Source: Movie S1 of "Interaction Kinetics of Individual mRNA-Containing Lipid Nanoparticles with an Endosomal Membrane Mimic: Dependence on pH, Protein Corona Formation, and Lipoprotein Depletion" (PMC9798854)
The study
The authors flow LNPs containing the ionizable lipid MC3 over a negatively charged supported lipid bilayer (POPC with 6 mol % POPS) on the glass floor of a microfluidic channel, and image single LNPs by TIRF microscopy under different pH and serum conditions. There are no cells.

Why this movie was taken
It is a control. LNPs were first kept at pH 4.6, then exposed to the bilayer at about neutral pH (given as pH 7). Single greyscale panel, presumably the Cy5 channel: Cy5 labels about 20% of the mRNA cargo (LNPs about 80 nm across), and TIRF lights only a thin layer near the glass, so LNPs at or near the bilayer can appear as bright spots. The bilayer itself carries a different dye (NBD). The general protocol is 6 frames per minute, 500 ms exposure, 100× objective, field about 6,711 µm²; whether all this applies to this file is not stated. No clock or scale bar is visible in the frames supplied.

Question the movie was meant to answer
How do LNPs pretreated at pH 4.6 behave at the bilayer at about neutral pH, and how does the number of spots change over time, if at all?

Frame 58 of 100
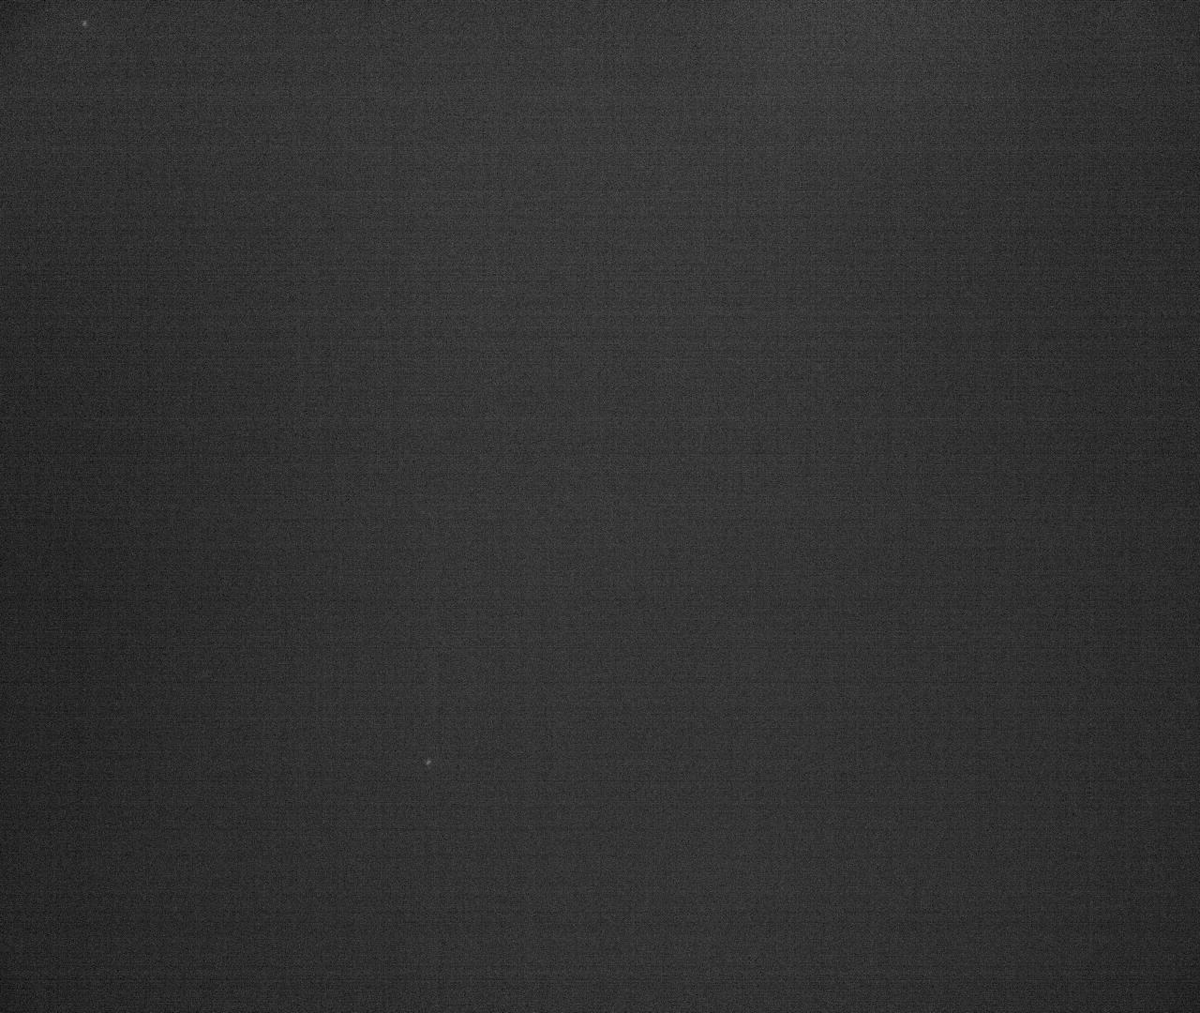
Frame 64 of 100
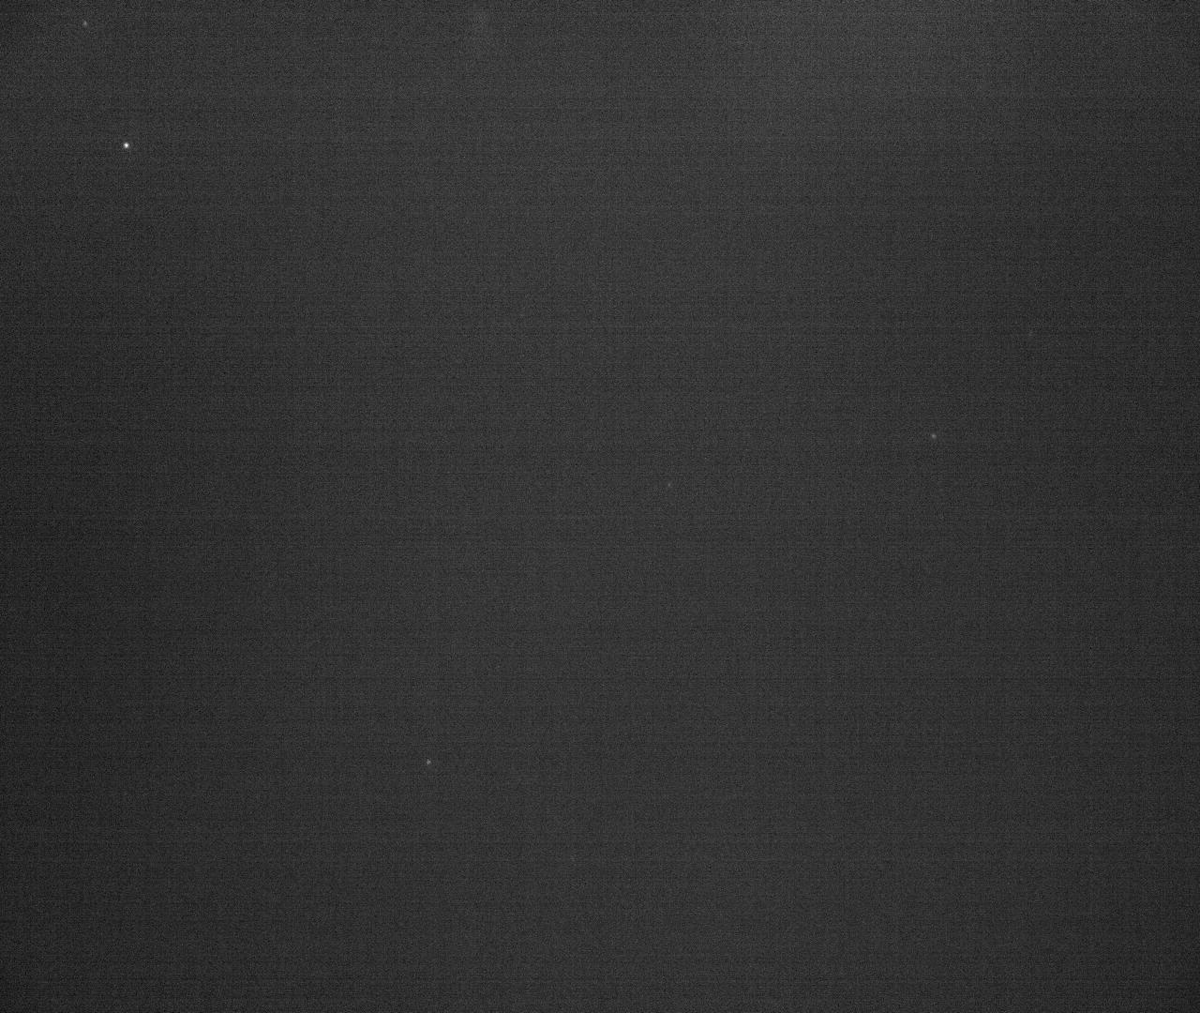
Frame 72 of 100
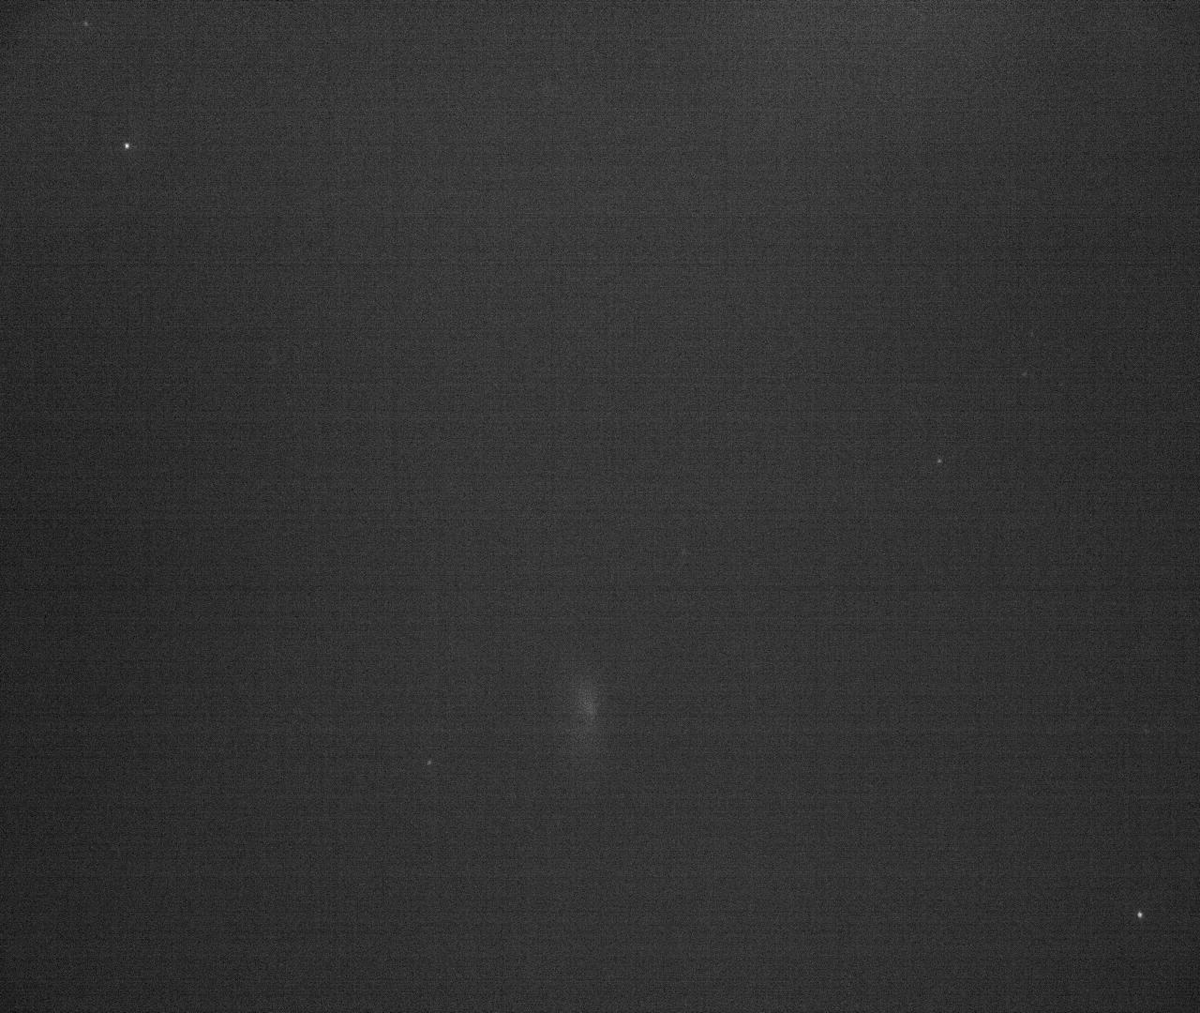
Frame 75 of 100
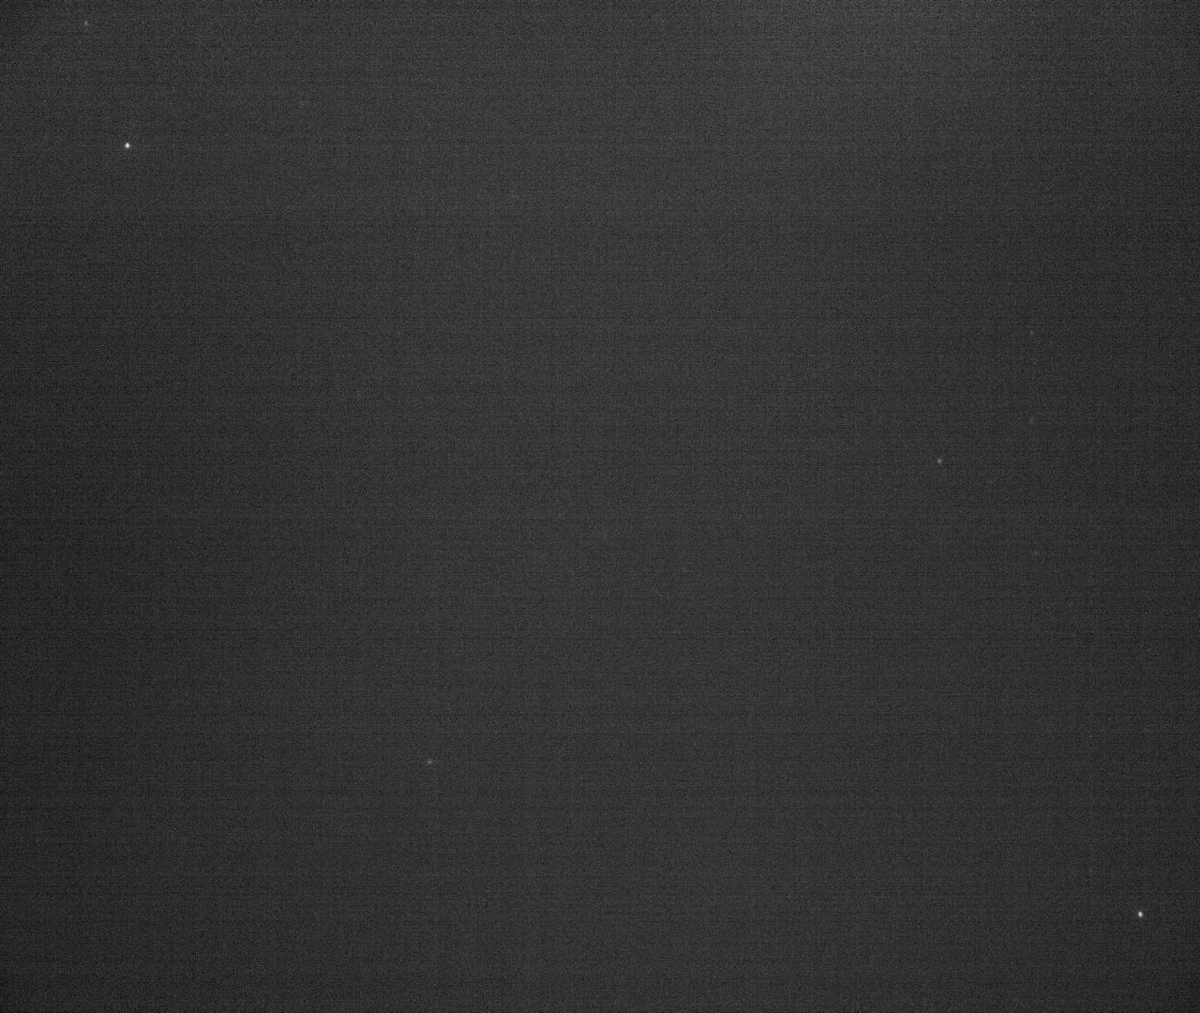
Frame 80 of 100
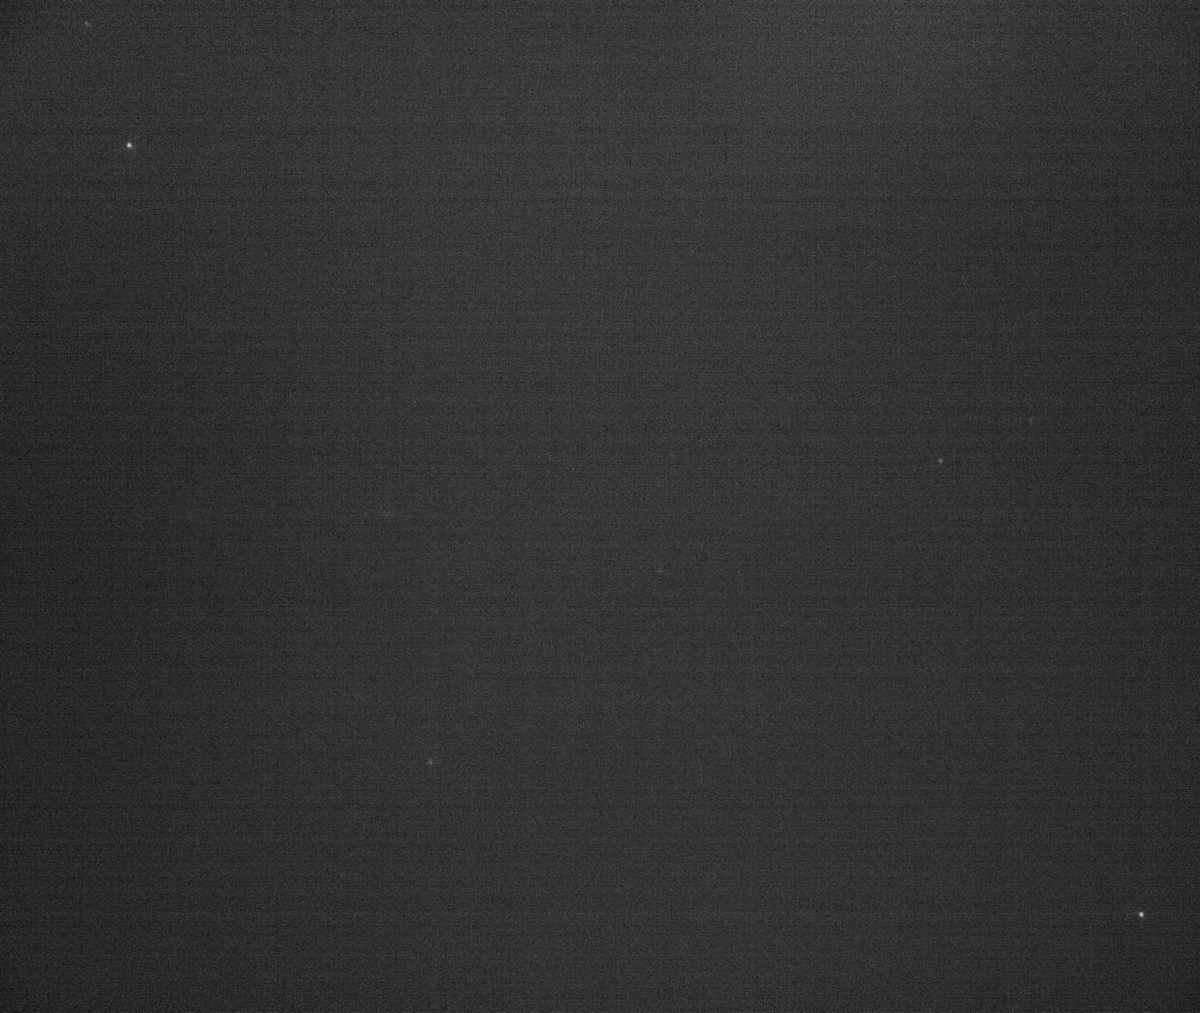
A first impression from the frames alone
LNPs glide one way along the bilayer and slow down before they arrest. Seen: the bright LNP lies about 6 and then 2.5 µm further on in successive frames (59 to 61), then never moves again. The fourth LNP advances about 2 µm (64 to 65) and a dim one about 3.5 µm by frame 73, both then fixed. Distances assume the stated field. At 10 s per frame this is roughly 0.2 to 0.6 µm/s, slow enough for a gliding particle to stay compact in a 500 ms exposure, as it does. Established: an unbound 80 nm particle leaves the TIRF layer in milliseconds, and a purely lipid-anchored one creeps without direction. Inference: flow drags or rolls weakly attached LNPs, which add contacts until they lock. This would be a surface-travelling intermediate between free and bound at near-neutral pH. The slowing rests on one three-point track, so repeated detachment and re-landing downstream remains possible.

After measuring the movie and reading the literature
Nanoparticles hop downstream along membrane before they stick
In one control movie, four lipid nanoparticles moved a few micrometres at a time, all in the same direction, before settling on an artificial membrane, and the sharpest test, on one of them, suggests that it stood still and hopped rather than gliding and slowing down.

What cannot be tested comes first: the movie shows one picture about every 10 s, so no particle is seen leaving or landing, and the flow was never reversed or stopped. Exposure, interval and flow direction are not documented for this file.

The control was meant to show that lipid nanoparticles pretreated in acid hardly stick to a negatively charged membrane at near-neutral pH. A few settle late on, and the first reader noticed some travelling before they stop. That holds for four particles. The brightest moves 6.15 then 2.44 µm and stays; the fourth moves 1.91 µm; dim B makes three steps of 2.9-5.0 µm; dim A, missed by the reader, three of 1.8-3.5 µm. All nine hand-linked steps go down the image. Automatic linking finds 11 such pairs, 10 downward, where chance placement gives about one; a looser linking was weaker, 18 of 27. Travel is not obligatory: two clear particles appear in place and the corner one shifts slightly the other way.

The interpretation needs changing. The reader argued that compact spots suit slow gliding. Synthetic gliders added to the real background say the opposite: at the stated 500 ms exposure the first speed would stretch the spot to 2.14 px, but the bright particle measures 1.70 and 1.61 px, as when fixed. This is decisive for two frames of one particle only, and fails if the exposure was really 100 ms. The dim particles look compact too, but one of their frames is stretched. The camera does record blur: one-frame spots are wider, mostly along the vertical (16 of 24).

So the bright particle probably stood still each time it was photographed and moved in between. Steady drift of a tethered particle would need about ten times the available drag. A brief release into sheared liquid gives the right direction and sideways spread; agreement in step length depends on the window I chose. Brief rolling remains possible. Slowing is not established: two of three multi-step particles shorten their last step, one does not. A rests for at least 30 s and probably moves again.

The source paper neither describes nor plots this. Hopping and re-landing is known for plastic beads and proteins on bilayers, and tethered nanoparticle mobility has been measured. I regard this as a new case of a known kind, in four particles of one movie, without repeat. Imaging at 10-50 frames per second with flow reversed would decide.

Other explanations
1. Continuous glide or roll (about 20%). For: one direction; A at f62 is stretched. Against: no blur in 2 of 2 testable frames at 0.5 s. Survives if exposure was much shorter.
2. LNP held by mobile lipids and drifting under flow, as in 2D flow nanometry (about 5%). For: known for tethered particles, which corrects the reader's premise that lipid-anchored particles have no directed drift. Against: D of 0.1 or more is excluded by compactness; drift and sideways spread need about 16 fN (bootstrap 6-64), wall drag on a 40 nm radius sphere is about 1.3 fN. A 140 nm radius aggregate would fit the force but not the compactness.
3. Brief contact rolling or sliding between stops (about 20%, inside stop-and-go). Not separable from liquid hops at 10 s sampling.
4. Different particles landing in turn (about 3% for the bright LNP, 10% for the dim ones). Against: 11 linked pairs against 1.1 expected by chance, 10 of 11 downward.
5. Stage drift or splicing (under 1%).
6. Slowing by added contacts: unsupported. 2 of 3 multi-step tracks shorten, and arrest inside a 10 s interval would shorten the last step anyway.

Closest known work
Nearest in mechanism: PMC11129298 (passages read), plastic beads on POPC bilayers under TIRF show confined motion plus desorption-mediated flights; and PMC4671060 (passages read), proteins hop through the bulk and rebind on bilayers. Neither concerns LNPs, and the passages read report no downstream bias.
PMC5036154 (passages read): bilayer-linked nanoparticles drift along the flow with random sideways motion. Differs: deliberate linkers, continuous motion.
PMC8517973 (passages read): the same method, mobility set by tether number.
PMC12673520 (passages read): DLin-MC3-DMA LNPs tethered to an anionic bilayer lose 2D mobility as pH falls.
PMC11363135 (passages read): LNPs bound at pH 7.5 have low mobility; released mRNA diffuses.
PMC12130878 (passages read): nothing on this.
Left as new: untethered LNPs showing downstream-biased stop-and-go before lasting capture.

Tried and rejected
Frame-lag shuffling as a direction null: persistent tracks leak into lagged pairs; replaced by randomised positions. Orientation of diffuse blobs: 25 of 43 taller than wide, inconclusive; replaced by fitted orientation of stretched spots. Brightness rise on arrest: bright LNP gains about 13% from f59 to f60 but lies near the frame edge, and the fourth changes little; not used. Blur of the fourth LNP: apparent speed too low to test. Step-length agreement of the hop model: depends on the window.

